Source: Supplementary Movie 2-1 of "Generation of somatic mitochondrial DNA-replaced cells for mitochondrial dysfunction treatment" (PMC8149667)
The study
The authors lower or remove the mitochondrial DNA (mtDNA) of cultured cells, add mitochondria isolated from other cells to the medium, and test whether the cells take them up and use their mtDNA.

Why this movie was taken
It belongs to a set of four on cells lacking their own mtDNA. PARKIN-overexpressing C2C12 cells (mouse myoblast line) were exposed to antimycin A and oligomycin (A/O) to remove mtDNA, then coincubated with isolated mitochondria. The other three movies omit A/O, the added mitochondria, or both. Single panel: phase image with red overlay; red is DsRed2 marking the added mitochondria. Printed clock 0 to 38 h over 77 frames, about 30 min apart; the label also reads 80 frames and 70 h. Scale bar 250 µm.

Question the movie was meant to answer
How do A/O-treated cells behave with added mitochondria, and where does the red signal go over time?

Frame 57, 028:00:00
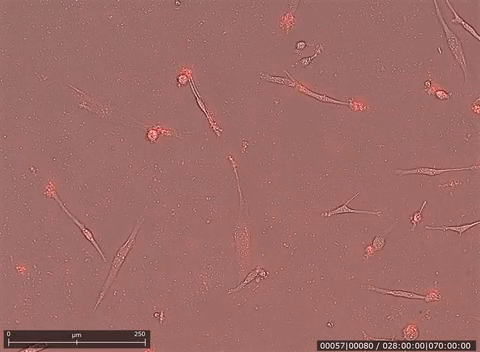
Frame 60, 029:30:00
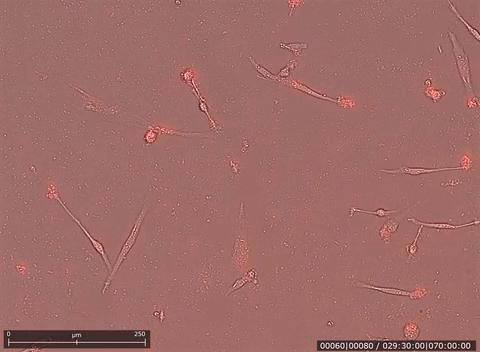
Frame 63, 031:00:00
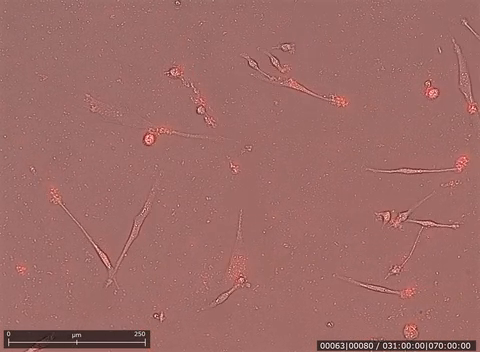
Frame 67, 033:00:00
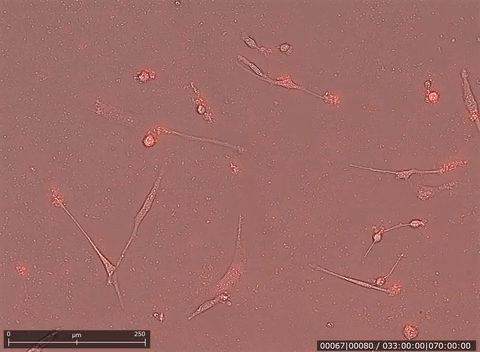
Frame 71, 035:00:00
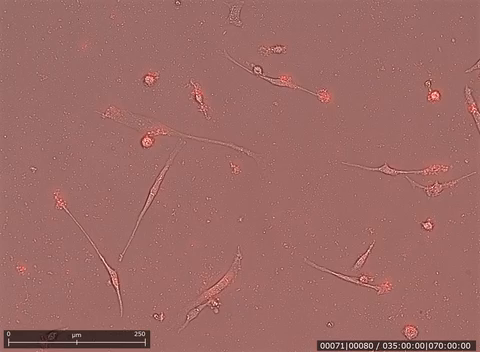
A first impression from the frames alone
A cargo-loaded tail fragment left behind stays put and visible for more than 9 h. From about 28:30 the torn tail leaves a DsRed2-bearing piece on the substrate; it is still at the same place in the last frame, and no cell collects it. Known migrating cells leave retraction-fibre vesicles (migrasomes), and mitocytosis expels damaged mitochondria this way. Here rear storage, tail stretching and fragment loss could amount to a disposal route for donor mitochondria that competes with their use. Inference only: the fragment could equally be an aggregate that was never inside a cell.

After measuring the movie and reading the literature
Torn cell tail abandons donor mitochondria clump
A crawling cell's stretched tail snapped and left behind a clump of red-labelled donor mitochondria that stayed in place for 9.5 hours, but a piece dropped beside it was later drawn onto another cell's process, so such clumps are not clearly a route of disposal.

What cannot be decided comes first: no membrane label, migrasome marker or optical section is available, so whether the red cargo was inside the cell is untested.

The event itself is real (1 fragment). Red donor mitochondria ride at the junction between a descending cell and an upper spindle. The two part at about frame 53-54, leaving red on the lower cell's tail tip. The tail is continuous at frame 57 and broken at frame 58, and both ends recoil. The stub shortens into a compact red body by frame 61, then moves about 1.2 px in 16 frames, with drift of 0.3 px or less and steady red signal. It is still there 9.5 h after the break.

The disposal reading does not follow. The fragment is about 18 x 28 µm by eye, roughly ten times a migrasome (0.5-3 µm), and forms by tail fracture. The authors say these cells could not engulf mitochondria. Staying put is not special: two clumps that no cell was seen to bring lasted 26 h and 34 h. And deposits can be moved again. A sister deposit dropped beside it at frames 47-52 was reached by a third cell's process at frames 63-66, and its body moved onto the tip. Its red signal is ambiguous: it had fallen before contact, and two background methods disagree afterwards. So movement is seen, uptake is not.

A similar sequence occurs in 1 of 2 other donor-mitochondria movies. In MOESM9, probably rho(-) fibroblasts, a larger cluster is left when a thin tether goes at frames 94-96. It lies on the substrate for about 36 h with one unexplained jump of about 9 px, and is then drawn onto another cell. I recognised none in MOESM6, probably untreated C2C12 with mitochondria. Thus 3 deposits in 2 movies, 2 of 3 later moved by a cell. Against a general rule, another tail parted at about frames 32-34 without an obvious deposit, and several loaded tails stayed intact. Breaks were not counted, so no rate or treatment effect is claimed.

I favour mechanical shedding of mainly surface-held clumps with a piece of tail (about 65%); the membrane and surface parts are inferred. Fracture of a poorly detaching rear is known, as are mitochondria-bearing remnants. Only the donor-mitochondria cargo is left as new, and the source paper does not mention it. A membrane label and a surface quench, imaged confocally before and after a break, would settle it.

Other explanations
1. Tail fracture carrying internalised donor mitochondria: about 22%. For: recoiling stub continuous with the tail. Against: authors report no engulfment. Untested.
2. Migrasome release or mitocytosis as disposal: about 5%. For: migrating rear, mitochondrial cargo, A/O stress. Against: about 18 x 28 µm versus 0.5-3 µm; made by fracture, not growth on a retraction fibre. No marker.
3. Aggregate never associated with a cell: about 5%. Against for A: site empty of red before the cell came. But two clumps that no cell was seen to bring, (21,267) at f10-77 and (455,183) at f2-53, persist 26-34 h, so persistence itself is not diagnostic.
4. Artefact: about 3%. Drift 0.3 px or less after f58, while neighbouring cells move and A stays.

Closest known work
Nearest opened: PMC7842960, fragmentation of migrating cells through distorted rear detachment. Same: the tail fails to release and pieces are left. Differs: caused by a bacterial effector, no donor mitochondria.
PMC11473597 (opened), migrasome review with mitocytosis: migrating cells leave mitochondria-bearing membrane that can stay or be engulfed by neighbours; differs in endogenous damaged mitochondria and 0.5-3 µm size.
PMC4190914 (opened), same donor method over 6 h: surface attachment and engulfment; no tail loss in the passages read.
PMC12226421 (abstract only): mitochondria-carrying migrasomes taken up by recipients. PMC5691206 (abstract only): spreading cells clear microparticles.
What is left as new: only the cargo, i.e. added donor mitochondria being left with a torn tail (3 deposits) and some moved by other cells (2 of 3).

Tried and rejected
Automatic search for red spots fixed for 12 or more frames: 19 in the main movie, 7 in MOESM6 (none at f77), 0 in the two movies without mitochondria. Rejected as a deposit count because it includes stationary cells and tails.
Red of B as proof of transfer: rejected, because it fell before contact and the two background methods disagree.
Partition of the original cluster between spindle, A and B: not trusted because of chroma compression.
First drift script failed, redone.
MOESM9 box measurement: at f132 cells enter the box (17010), and the deposit jumps about 9 px between f128 and f136 as other debris also changes; whether cells or plate handling did this is unresolved. After f168 the box values scatter (488, 4782, 7040, 250), so the pick-up rests on the images, not on numbers.
Clump near (456,178): not a tail deposit, present from f2; a cell reaches it from about f64.

